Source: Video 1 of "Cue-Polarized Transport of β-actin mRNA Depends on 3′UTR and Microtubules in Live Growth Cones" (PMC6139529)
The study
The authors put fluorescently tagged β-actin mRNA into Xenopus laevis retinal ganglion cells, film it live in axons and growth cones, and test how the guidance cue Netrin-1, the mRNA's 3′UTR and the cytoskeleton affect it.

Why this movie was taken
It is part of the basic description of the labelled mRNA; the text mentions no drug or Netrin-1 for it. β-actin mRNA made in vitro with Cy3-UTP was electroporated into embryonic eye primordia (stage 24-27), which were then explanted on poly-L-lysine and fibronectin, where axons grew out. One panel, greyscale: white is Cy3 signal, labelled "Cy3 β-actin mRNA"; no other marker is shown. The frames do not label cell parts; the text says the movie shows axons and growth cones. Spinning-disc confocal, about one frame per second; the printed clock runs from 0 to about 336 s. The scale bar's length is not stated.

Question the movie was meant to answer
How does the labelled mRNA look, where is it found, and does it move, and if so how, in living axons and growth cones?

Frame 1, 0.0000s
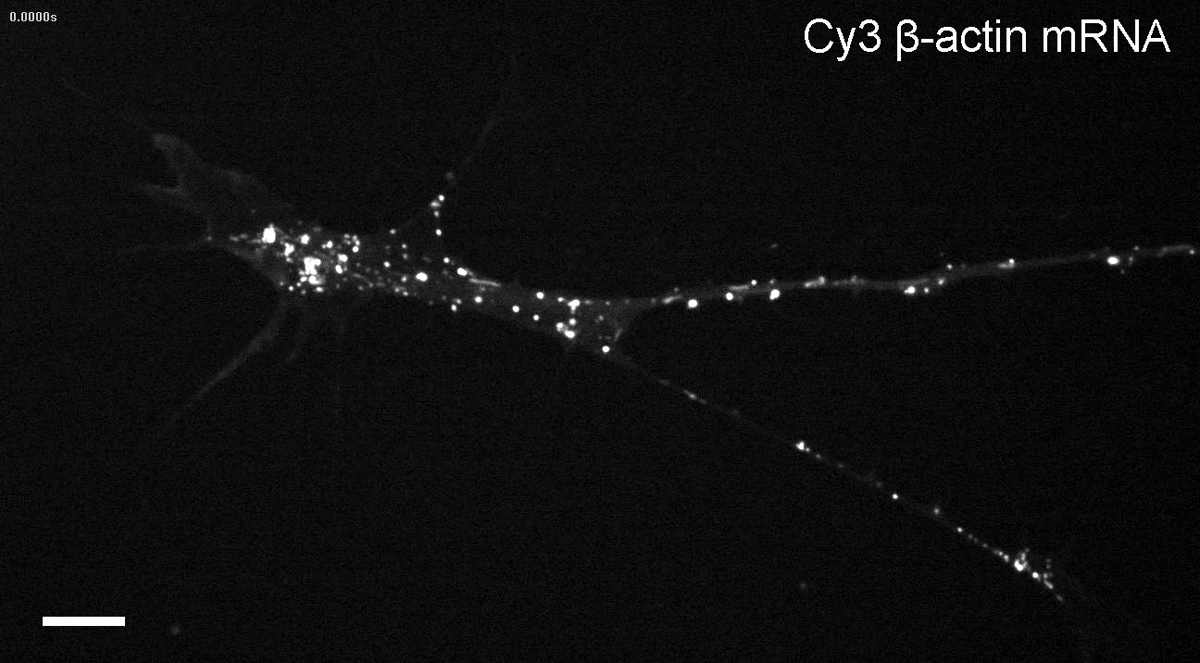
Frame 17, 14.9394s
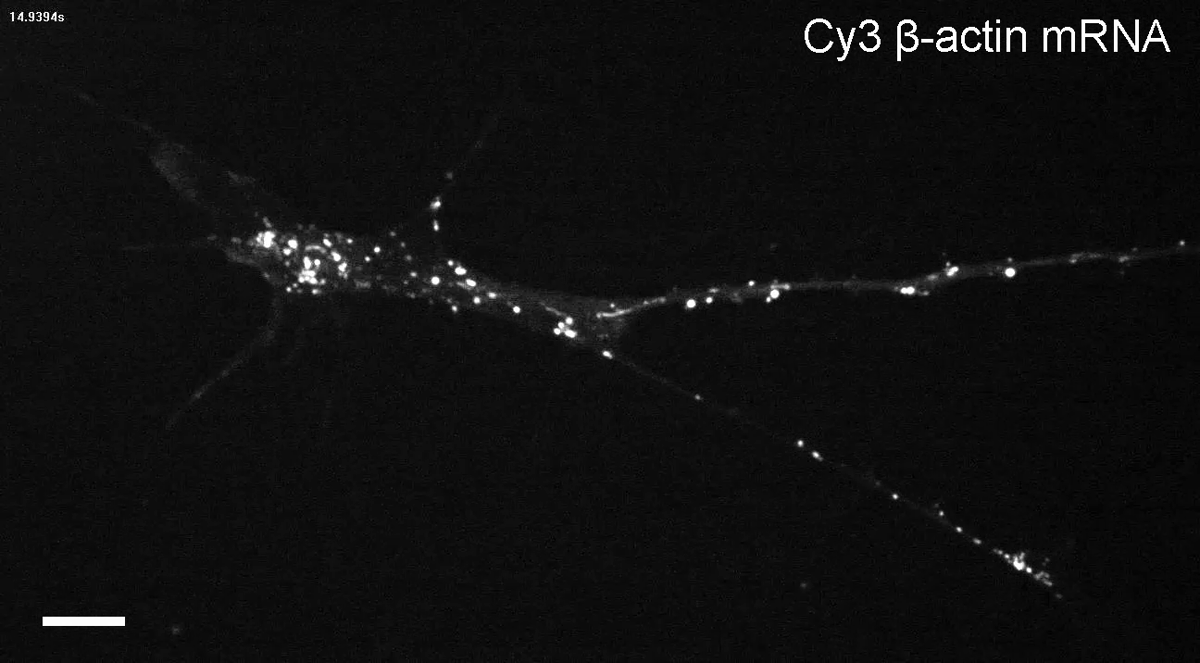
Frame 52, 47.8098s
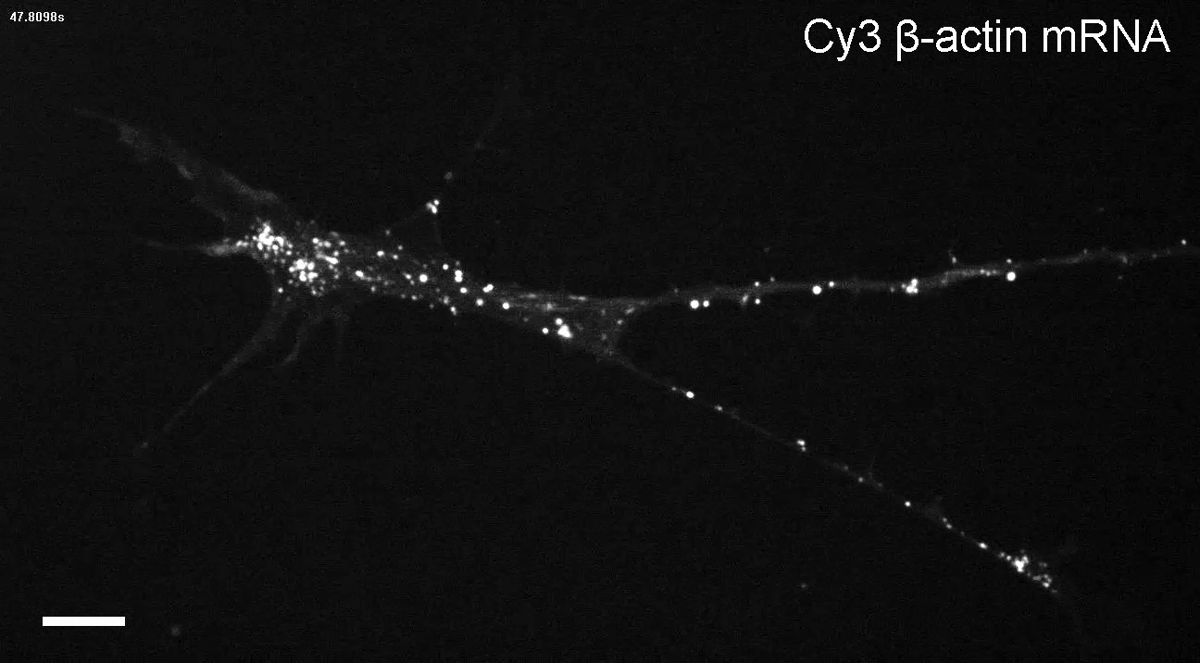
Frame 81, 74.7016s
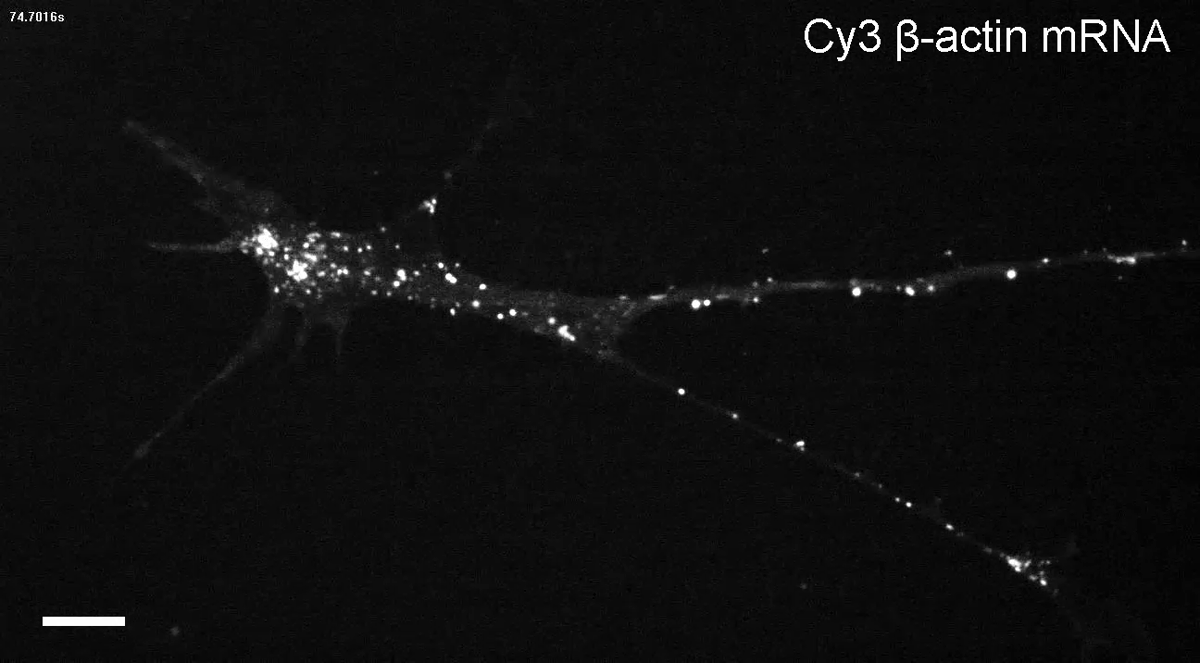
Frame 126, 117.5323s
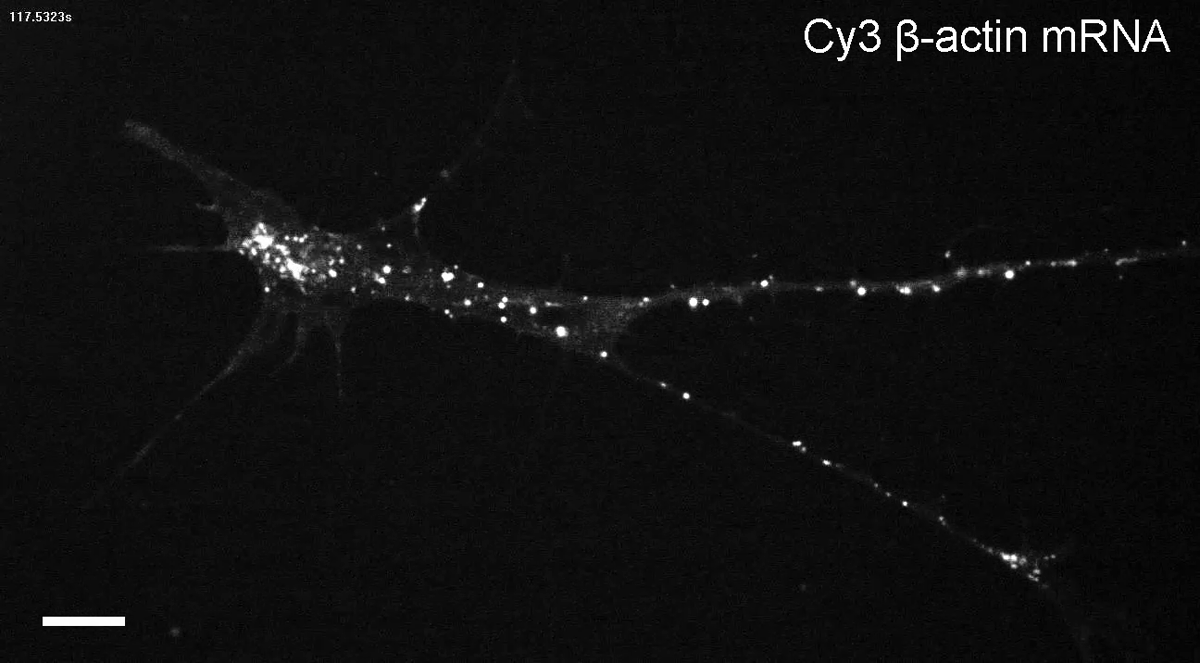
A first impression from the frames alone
A group of separate granules becomes one large, long-lived spot. The cluster first shows several resolved puncta. It tightens by about 60-75 s and appears as one large bright spot by about 95 s, which persists to the end, sometimes elongated. One granule was seen leaving, so departures contribute, but the remainder looks larger and brighter than the original members. Coalescence of RNP granules, clustering on one organelle, or tight stacking are possible. It contrasts with the other wide-region group, which resolves into separate puncta late on.

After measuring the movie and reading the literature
Crowded RNA granules become one unresolved bright patch
In one nerve fibre, a cluster of fluorescent RNA granules lost at least three members and the rest, holding roughly four to six granules' worth of light, stayed for about four minutes as one bright patch, but the movie cannot tell whether they fused or merely sit too close to be separated.

What cannot be settled comes first. Telling crowding from fusion needs two-colour mRNA, bleaching of half the spot, or sharper unclipped images. None exists for this movie, and the shape test I could run does not discriminate: one fused body and four close granules give the same fitted widths.

What is seen is one event, in one axon. Near the branch, about five to seven touching granules at the start become, by frame 94, one patch that lasts to the last frame. Area falls from 232 to about 100 px while isolated granules stay at 28-34 px, so focus is not responsible. Three granules are seen to leave, by about frames 63, 89 and 99. They carry about 24,000 units of light out of about 63,000; 30,000-38,000 remain, so the books close roughly without growth. The patch equals four to six isolated granules and gains nothing after frame 97. It is brighter than one member because several members stayed. The sums are rough, since bright pixels are clipped.

Evidence pulls both ways on joining. For it: during frames 97-200 the patch is as round as a single granule (aspect ratio 1.2) and rounder than other large spots (1.4-1.7), and in 260 frames it never opens into separate puncta. Against it: after frame 200 the aspect ratio rises to about 1.7, while isolated granules stay at 1.23-1.27. But a faint spot lies just to the right in many of those frames, so the lobe could be a late arrival. It is nearly absent at frames 324-357, where the patch is still elongated.

The patch is wider than any point source, so it is an extended object. I keep unresolved crowding as the likeliest reading, about 60 per cent, with joining into one body at about 30-35 per cent in all and the specific, stable-body-within-100-s version at 20 per cent.

No repeat was measurable in 0 of 3 other movies; two other sites in this movie also hold large spots, one of which grows abruptly.

The source paper says granules may become stationary 'as if anchored' and shows one RNA worm splitting, but I found no account of granules joining. Its Figs 1-4 and 8, S2 and S5 were opened. The nearest known work finds larger, brighter and slower RNA granules on endosomes in the same kind of axon; docking at branches is also known. A shared organelle could hold this crowd, but that cause is untested here.

Conclusion: the observation is confirmed; its cause, and whether the granules fused, remain open.

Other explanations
1) Joining into one larger body, gel-like or irregular, about 30%: for, roundness at frames 97-200, long life, and the fused-body simulation fits; against, later elongation with lower solidity (0.84-0.87; simulated smooth bodies 0.92-0.96, though other large spots are also 0.85-0.91, so weak). No joining step is resolved.
2) A relaxed liquid droplet, about 5% (separate from 1): predicts lasting roundness; came out against after frame 200, unless the late lobe is an arriving spot.
3) Depth stacking alone of distinct granules or a display effect, about 5%: neighbours do not widen and clipping does not widen a point source, but clipping does exaggerate the single-spot look.
Cause in either case, not counted separately: a shared organelle such as a late endosome/lysosome, or an actin pocket. Untested; no second marker in this movie. Fig S5 shows some Cy3-RNA granules overlapping LysoTracker.

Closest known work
Nearest: PMC6333918 (opened, passages): Xenopus RGC axons, Cy3-RNA; brighter granules are slower, and granules touching endosomes are larger, brighter and slower. Same: cell type, dye approach, large slow RNA spots. Different: bulk endogenous RNA, snapshots of size, no account of separate granules becoming one spot in the passages read. PMC5563073 (opened, passages): RNA docks at emerging branches in vivo; here an existing branch in vitro. PMC9804286 (opened, passages): beta-actin mRNA held in actin patches of axons, single mRNAs. PMC6639396 (opened, passages): docking and undocking at synapses in dendrites. PMC6565635 (opened, passages): Imp granule coalescence discussed, FRAP; no merging event in the passages. PMC9133736 (opened, keyword only): nothing relevant found. PMC6890474 (abstract only): RNA granules tethered to lysosomes. Left as new: only the one time sequence of crowding plus departures.

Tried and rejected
- My first argument, that width and roughness rule against fusion, was withdrawn: a single smooth body fits the widths too.
- Fixed-width multi-spot fits: two-spot separation about 4-6 px and 3-4 components usually preferred, but amplitudes hit limits and a halo is fitted; member counts from it not used. Its totals are used only as a rough budget.
- Fit of the departing granule at frame 91 failed (touching the cluster) and of the upper granule at frame 110 gave a blended shape; both excluded.
- Light relative to isolated granules differs with the selection: about 4, 4.3-5.5.
- Automatic search for large lasting spots found this patch as its longest cell track, but in other movies mostly labels, bars and saturated crowds.
- Other wide-region group (frames 236-356): it enlarges abruptly at frame 254 and another large body is present by frames 314-317, so large spots can also arrive ready-made.

